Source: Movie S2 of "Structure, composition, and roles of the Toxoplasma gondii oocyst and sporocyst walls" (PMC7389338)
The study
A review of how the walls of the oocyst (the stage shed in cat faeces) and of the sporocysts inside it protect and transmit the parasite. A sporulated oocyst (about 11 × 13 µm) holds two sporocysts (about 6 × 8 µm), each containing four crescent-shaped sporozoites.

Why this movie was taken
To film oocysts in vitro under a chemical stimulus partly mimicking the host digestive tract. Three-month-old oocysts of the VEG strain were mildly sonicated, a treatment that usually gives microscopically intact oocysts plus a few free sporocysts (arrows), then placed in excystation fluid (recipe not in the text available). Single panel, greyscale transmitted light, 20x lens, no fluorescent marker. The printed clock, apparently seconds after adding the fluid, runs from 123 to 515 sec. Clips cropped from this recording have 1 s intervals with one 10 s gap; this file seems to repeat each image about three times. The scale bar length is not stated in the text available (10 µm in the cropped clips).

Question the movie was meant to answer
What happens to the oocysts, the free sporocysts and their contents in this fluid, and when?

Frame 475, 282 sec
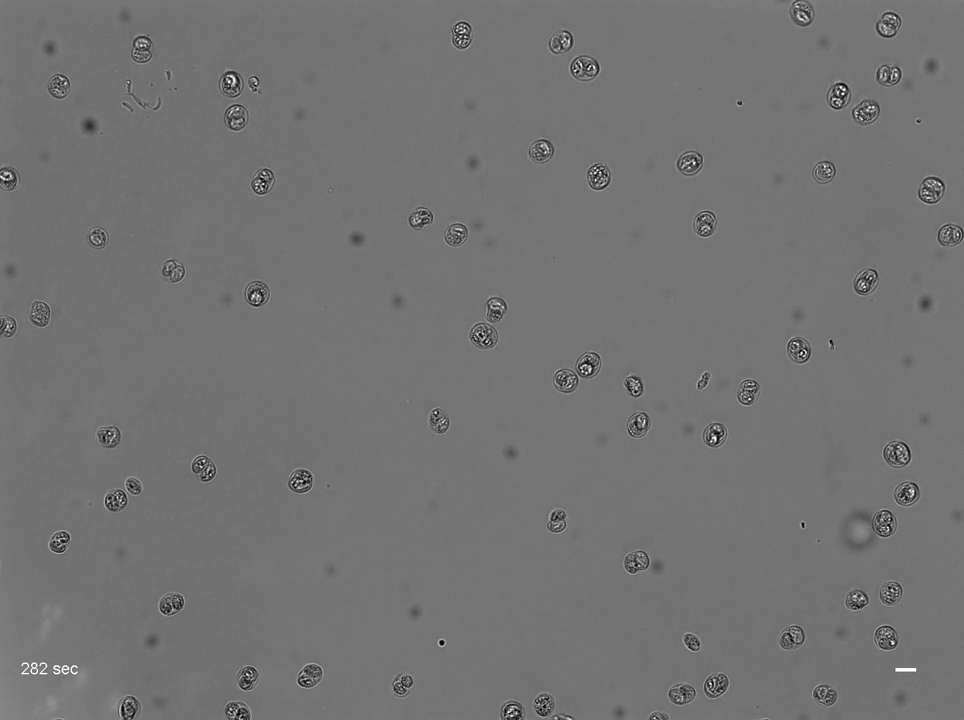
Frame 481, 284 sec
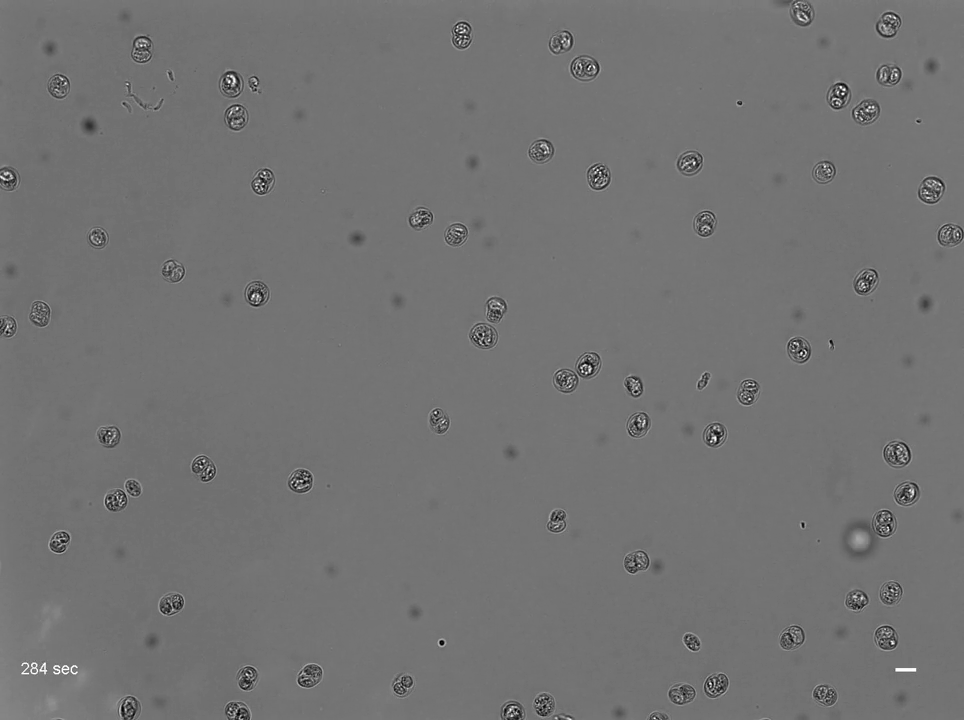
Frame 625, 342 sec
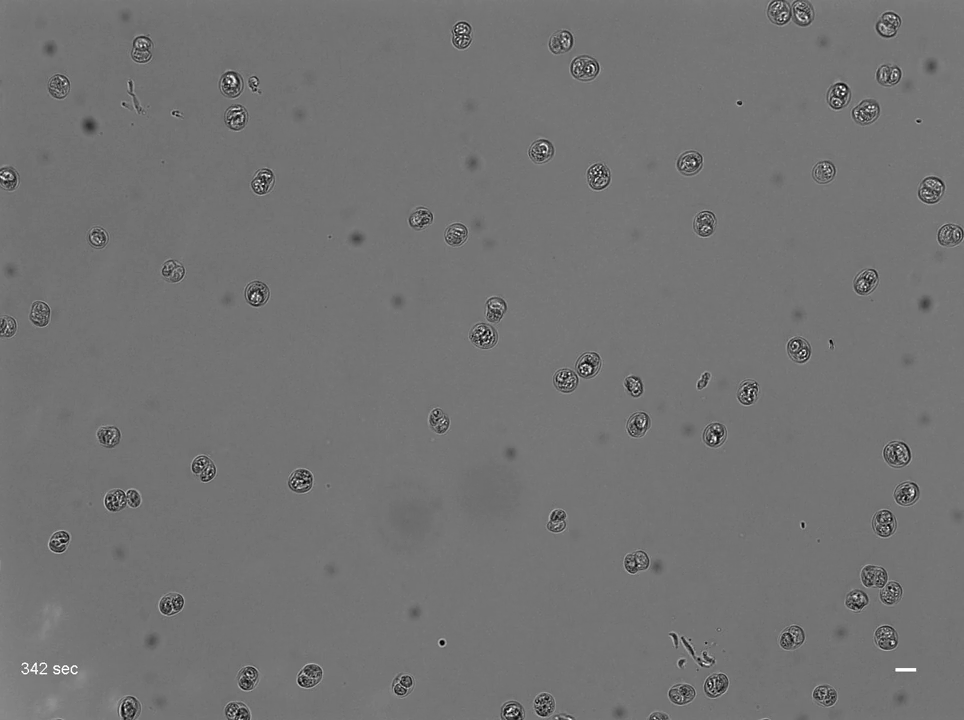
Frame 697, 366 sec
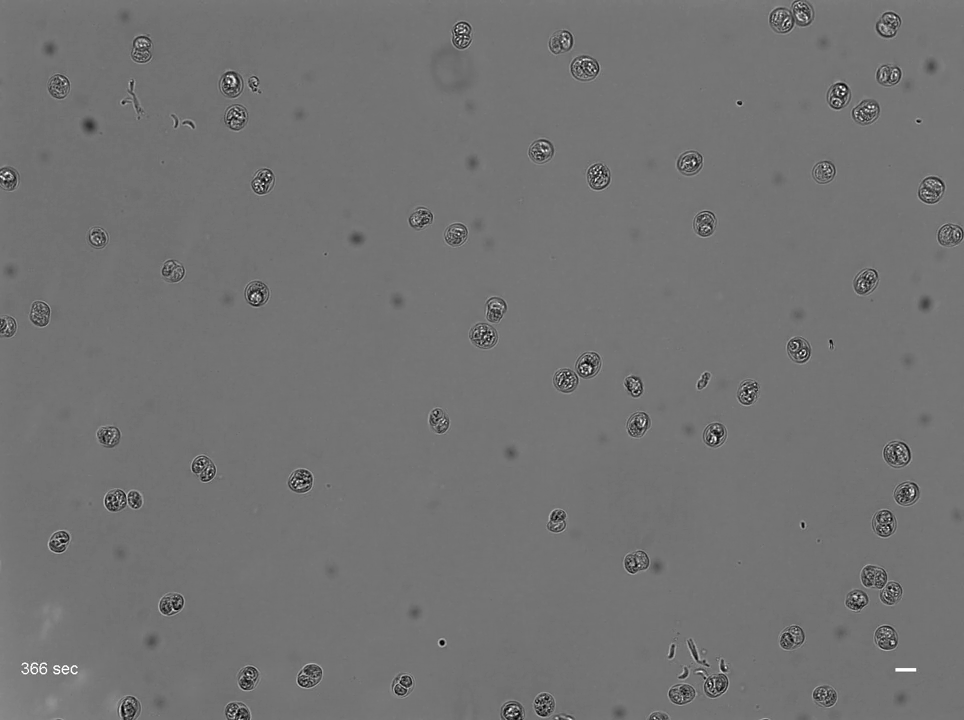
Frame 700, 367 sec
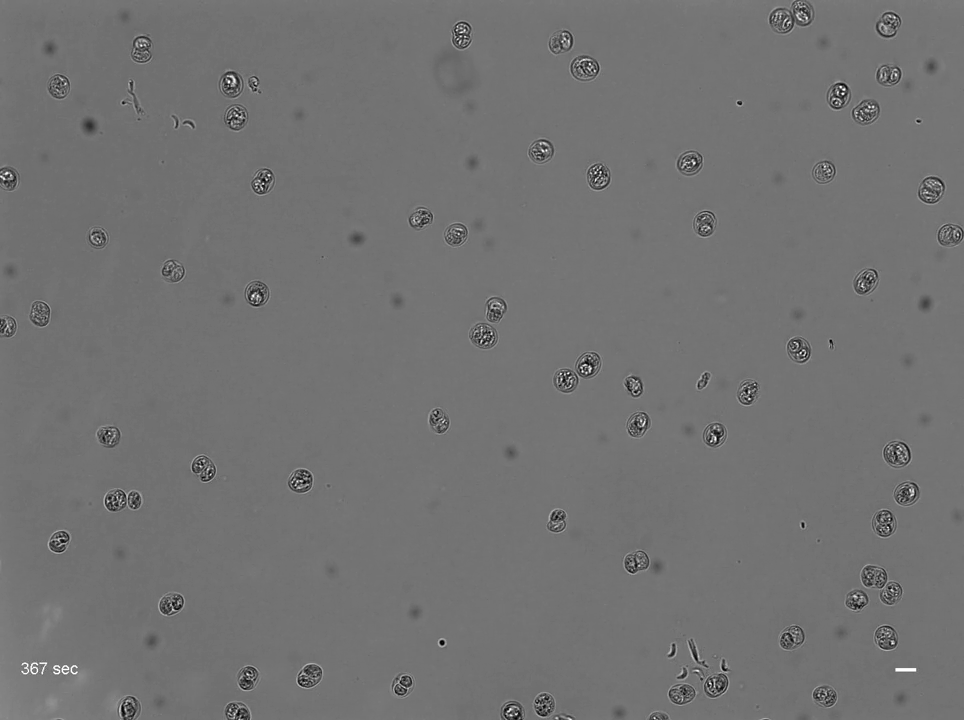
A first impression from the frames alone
Sporocysts open inside oocysts whose outer wall looks unbroken, so the trigger crosses the outer barrier within minutes. Frames: in the large oocyst, two rounded sporocysts at about 276 sec become one sporocyst plus sweeping elongated streaks at 279-281 sec, then a tangle that keeps changing. Several other oocysts later lose their paired outlines, while most neighbours stay fixed, so focus or drift is a poor explanation. Known: the oocyst wall is regarded as highly impermeable and resists digestive agents, whereas bile salts open sporocysts. Inference: whatever opens the inner wall (fluid components, or an ion or pH change they cause) passes a wall that still confines whole parasites. The responding minority may have an invisible crack from sonication or a naturally more permeable wall.

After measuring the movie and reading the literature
Parasites hatch inside their still-closed-looking outer shell
In bile-containing fluid, about 12 of 60 Toxoplasma oocysts opened one or both inner capsules within about nine minutes while their outer shell showed no hole visible at this magnification; the paper itself films and describes this, and whether the shell was truly unbroken was not tested.

What cannot be tested comes first. The claim that a trigger crosses an unbroken wall needs a tracer, electron microscopy of the responders, and unsonicated and pre-fluid controls. None exists in these movies.

A Toxoplasma oocyst is a box within a box: a tough outer wall holds two sporocysts, each with four sporozoites. Bile salts open the sporocyst; the outer wall is thought to resist them. The first reader saw sporocysts opening while the outer wall looked whole.

That event is real. In the large oocyst, two sporocysts are outlined until 278 s; one gives way to long streaks at 279-281 s, then a restless tangle, beside a neighbour that never changes. I listed 60 settled oocysts. By eye, unblinded, 12 lost one or both sporocyst outlines by 515 s and four more were ambiguous. The first reader's "about nine others" is close. Motion alone is a poor counter: 24 of 60 pass a two-fold rise, including oocysts that plainly stay two-lobed, values form a continuum, and onset times move with the threshold. Outer contours of most responders changed little in size, and no parasite was seen to leave them.

The inference is weaker. "Unbroken" means no break visible at 20x in a sample sonicated to crack walls. In Movie S5 one oocyst leaks sporozoites through a gap while its neighbour stays quiet. Three free sporocysts opened at about 180, 305 and 480 s, so the outer wall caused no obvious delay in responders; three are too few to prove it. Intact oocysts are reported to exclude fixatives and to shield sporocysts from bleach. Against a leak, no crack is seen in any of the 12, visibly dented oocysts do not respond, and the graded motion would suit graded permeability as well. I favour an unseen leak (about 65%) over a permeable but whole wall (about 25%). That the fluid is the trigger is itself inferred.

The observation is not new. Movie S4 is a crop of this very oocyst, captioned as excystation within an oocyst at about 280 s. The text describes sporozoites activated "still enclosed by the oocyst wall", Figure S1 says most oocysts hold remnants of at least one sporocyst after 20 min, and wall permeability is named as unknown. What remains is a count, 12 of 60, and a question the authors already pose.

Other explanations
1. Solutes (bile, bicarbonate/CO2) cross a structurally unbroken but naturally more permeable wall. For: no visible breach in the 12; parasites confined; staggered, graded responses. Against: sonicated sample, no tracer, no unsonicated control. About 25%.
2. Warmth or spontaneous activation. For: the 2016 paper allows that 37 °C alone may excyst a few oocysts; no pre-fluid footage. Against: 20 min at 37 °C preceded the fluid, yet sporocysts were still paired at 199 s in the responders. About 6%.
3. Sporocysts stay closed and only roll, or focus/drift. For: explains several of the 24 motion-positive oocysts and perhaps the 4 ambiguous ones. Against, for the 12: long streaks, lost paired outlines, static neighbours; and opened sporocyst remnants inside oocysts in Fig. S1. About 4% for the large oocyst, higher for the late or partial ones.

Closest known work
PMC7389338 (opened; source): same oocyst, same time, and the same outcome across the sample in Fig. S1. Left as new: only a count (12 of 60) and approximate motion onsets; the permeability claim is untested.
PMC5027544 (opened at passages): sonication then bile extract and bicarbonate to obtain sporozoites; 37 °C alone may excyst a few oocysts; breaks in the oocyst wall inside macrophages. Differs: macrophage-driven.
PMC8496345 (opened at passages): intact oocysts exclude fixatives and shield sporocysts from bleach. Differs: bleach, no excystation.
PMC7248298 (opened at passages): wall almost impermeable; its opening limits excystation.
Christie et al. 1978 and Ferguson et al. 1979d: not opened; known only through the source text.

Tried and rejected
Drift, focus or duplicated frames as the cause in the 12: rejected. Swelling or rupture of the outer wall at opening: no consistent area change. A visible crack or dent predicting response: not resolvable, and dented oocysts stay quiet. Motion alone as a count of openings: rejected, 24 of 60 pass 2-fold including false positives, and onsets shift with threshold and window. A 3/3 versus 14/60 Fisher comparison of free and enclosed sporocysts (P = 0.017): not relied on, since the free ones were chosen by the authors' arrows and the split predates the full count. My earlier figures of "9-11 of 14" and "fourteen responders" are replaced by 12 of 60 opened and 4 ambiguous.

